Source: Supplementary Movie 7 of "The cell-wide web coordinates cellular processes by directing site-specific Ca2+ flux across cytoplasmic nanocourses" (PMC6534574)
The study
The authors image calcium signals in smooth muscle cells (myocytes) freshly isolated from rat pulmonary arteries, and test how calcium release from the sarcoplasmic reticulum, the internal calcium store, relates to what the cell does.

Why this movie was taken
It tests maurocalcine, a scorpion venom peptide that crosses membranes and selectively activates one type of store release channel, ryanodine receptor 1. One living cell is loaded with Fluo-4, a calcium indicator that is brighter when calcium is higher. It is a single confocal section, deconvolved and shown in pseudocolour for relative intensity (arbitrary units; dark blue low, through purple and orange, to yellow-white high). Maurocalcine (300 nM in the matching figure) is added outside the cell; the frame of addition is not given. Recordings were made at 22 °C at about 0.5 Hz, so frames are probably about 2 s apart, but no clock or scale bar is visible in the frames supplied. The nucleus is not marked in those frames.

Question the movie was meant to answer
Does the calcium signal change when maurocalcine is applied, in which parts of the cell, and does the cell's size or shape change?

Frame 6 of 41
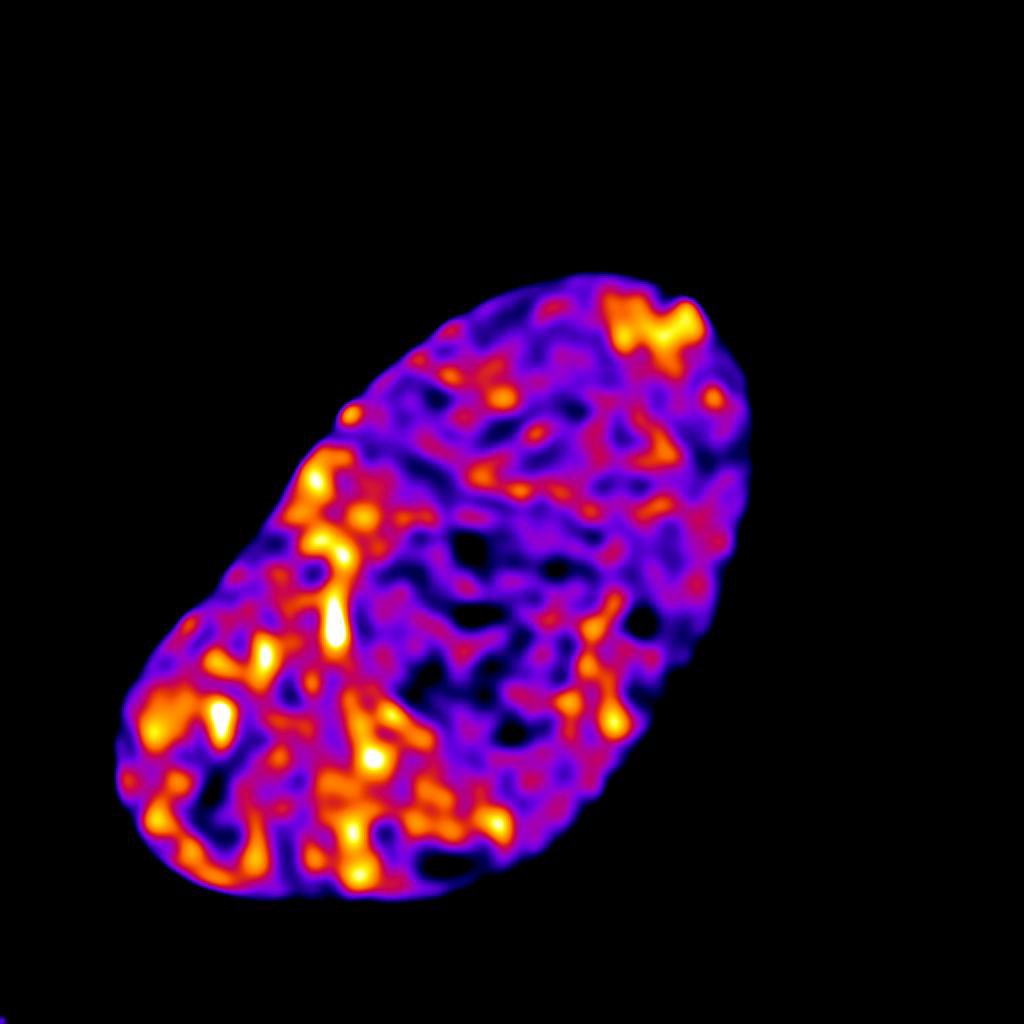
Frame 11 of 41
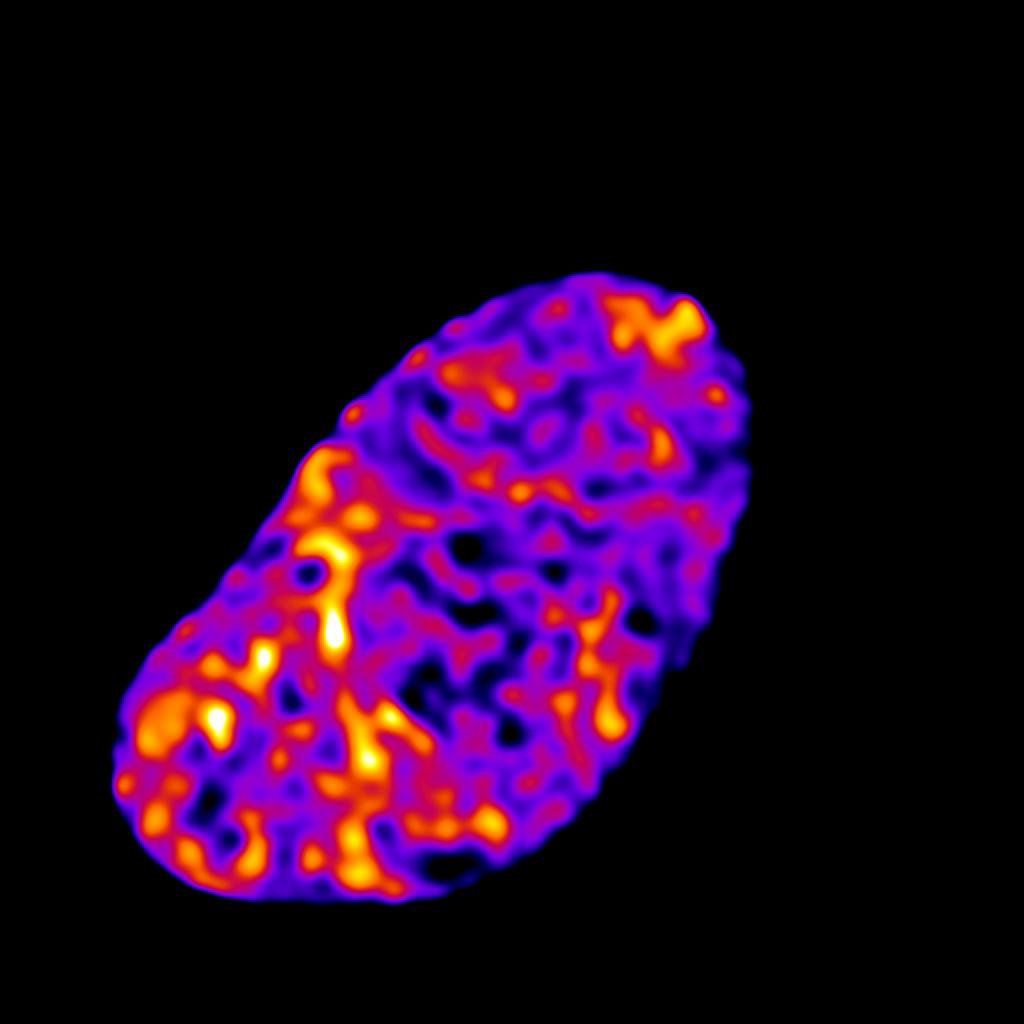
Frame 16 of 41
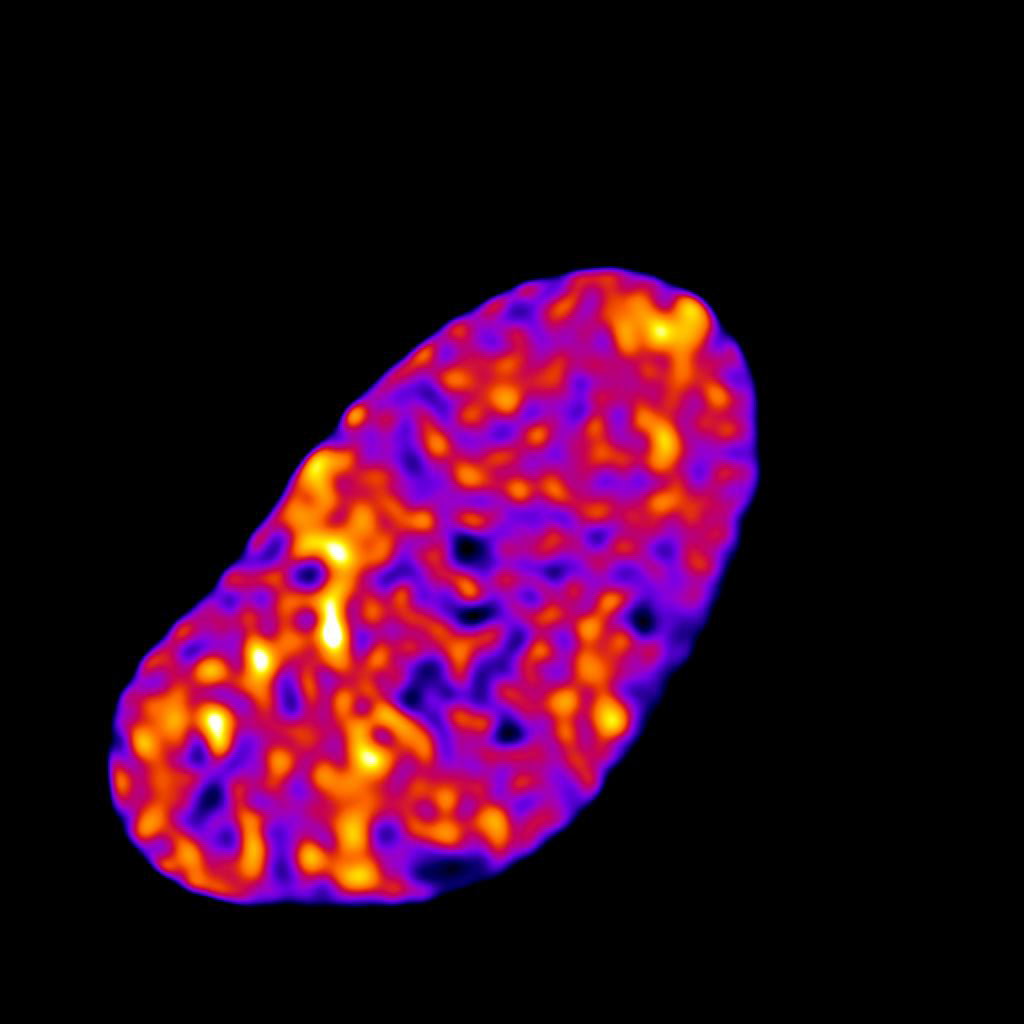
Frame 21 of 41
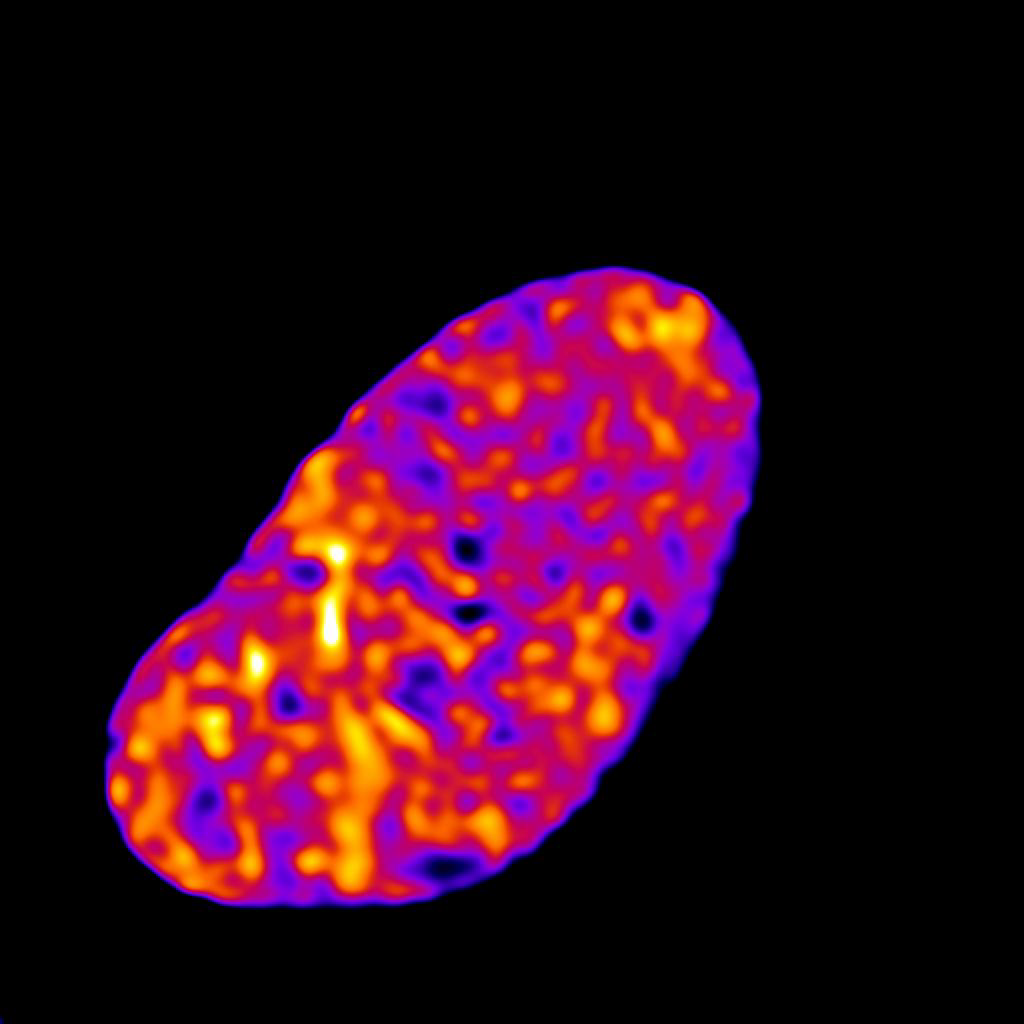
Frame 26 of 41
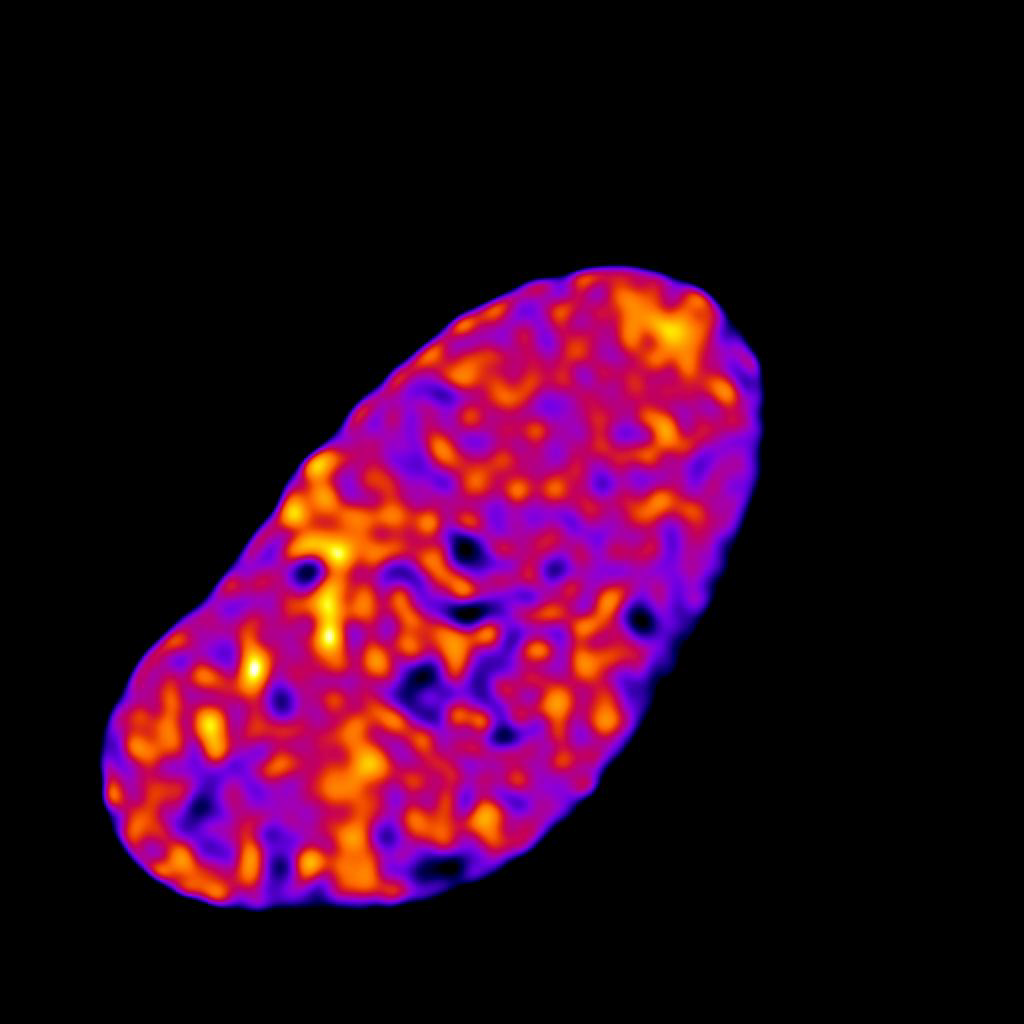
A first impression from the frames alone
Steady elongation with internal stretch that starts before the clear calcium rise and ignores each calcium swing. Seen: the two ends move apart while the flanks draw in (earlier notes: nearly 8% longer, about 6% narrower). Internal foci and dark spots separate too. Lengthening is visible before the step at frame 16, continues through the dips near frames 18, 22-27 and 33-36, and stalls near frame 38. Established: a rise in bulk cytosolic calcium normally favours shortening of smooth muscle. Inference: the cell is relaxing while interior calcium is modestly raised. The driver may be release beneath the membrane that is too local to see, or a relaxation that began before the peptide acted. The near-constant rate looks more like slow crossbridge detachment or elastic recoil than a response to each calcium change.

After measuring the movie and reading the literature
Muscle cell lengthens without tracking its calcium
In one of one whole-cell recordings with a venom peptide, an artery muscle cell slowly lengthens about 8% and narrows about 5% without following quick changes in its overall calcium signal, a relaxation the paper already reports and whose cause this movie cannot show.

What could not be tested comes first: there is no vehicle-treated cell, no marked addition frame, no z-stack and no second whole-cell maurocalcine movie. The result is one of one cells, and its cause is open. One test also went against the first reader: the deepest part of the cell brightens by about 2% per frame from the start. Lengthening therefore precedes only a rise in the whole-cell average, not a rise in calcium everywhere. Fig. 3c agrees, with nuclear signals climbing early.

The lengthening itself is real. The outline grows 7.9% and narrows 5.3%, at all three thresholds tried. Interior texture stretches the same way by about 5-6% and thins by about 4%, in a method that recovered a synthetic stretch. The interior figure is smaller than the outline figure, more than half the tracked patches failed, and the regional maps disagree, so I claim only a whole-interior stretch. The pace is nearly linear but quickens after about frame 9, and there is no stall before the last frame.

Does it ignore each calcium swing? Internal strain does (r=0.07), and a shortening of 0.1% per standard deviation would have shown up as r=-0.43. The outline does not quite: length, width and especially area are larger in brighter frames (r=0.40, 0.58, 0.86). That is the sign a brightness threshold gives, and not the sign of contraction. Area, the measure plotted in Fig. 3d, may share this weakness, though I do not know how the authors drew their outlines.

A longer, thinner cell fits slow relengthening at about constant volume, if the cross-section is round. Tilt or refocusing alone fits less well, but sharpness falls throughout and a mixture cannot be excluded. Spontaneous creep is the main rival: the angiotensin cell shortens and widens for 30 frames before its wave, although it also rotates and its drug timing is unmarked. The LysoTracker cell hardly changes.

The paper already names this relaxation, plots area in three cells, and notes that deeper calcium curiously does not fall; a 2020 review repeats it. Supplementary Figs. 5 and 6 add no time course of shape. What remains is kinetic detail from one cell. Verdict: real, essentially reported, cause unproven; vehicle cells with marked addition and z-stacks would decide.

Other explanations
1) Spontaneous slow creep or settling, unrelated to the drug (about 23%). For: present from the earliest frames; 1 of 2 measurable cells without maurocalcine (Movie 10) also changes shape smoothly, in the opposite sense, before its calcium wave. Against: that cell also rotates, so it may be moving or tilting, and when angiotensin went on is unmarked; Movie 5 barely changes; Fig. 3d, n=3. The peer-review reply says tetracaine and thapsigargin block the responses, but says pre-incubation hampers shape analysis of resting cells and I found no shape data with blockers.
2) Tilt or focal drift (about 14%). For: sharpness falls steadily, single section, interior strain less than outline. Against: tilt alone should not narrow the flanks and drift through a convex cell should scale both axes the same way. A mix of the two is not excluded without a z-stack.
3) Brightness or threshold artefact (about 3% for length and width). Against: brighter should look wider, but the cell narrows. It does explain much of the frame-to-frame area wobble (r=0.86).
4) Osmotic swelling: width falls, so disfavoured.

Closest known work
PMC6534574 (opened; source): the same cell and relaxation, and the same remark that deeper calcium does not fall; differs in plotting only before/after area. PMC7587525 (opened; Evans review 2020) repeats it. Left as new: the time course, interior stretch, and lack of frame-to-frame coupling in one cell. PMC6930021 (abstract only): sparks activate potassium channels and lower global calcium, the textbook route; differs because bulk signal does not fall here. PMC5093982 (abstract only): intact artery, ryanodine constricts, dependent on calcium sensitivity.

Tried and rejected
Onset before any calcium rise: rejected, deep interior rises over frames 1-14. Calcium step at frame 16 and constant rate: rejected. Stall near frame 38: rejected. Threshold artefact for elongation: rejected. Regional strain map: methods disagree, not claimed. Elongation in other whole-cell movies: 0 of 2 measurable. Six literature searches on maurocalcine, single-myocyte relengthening and sparks found no closer measurement; this is a limited search of open papers.

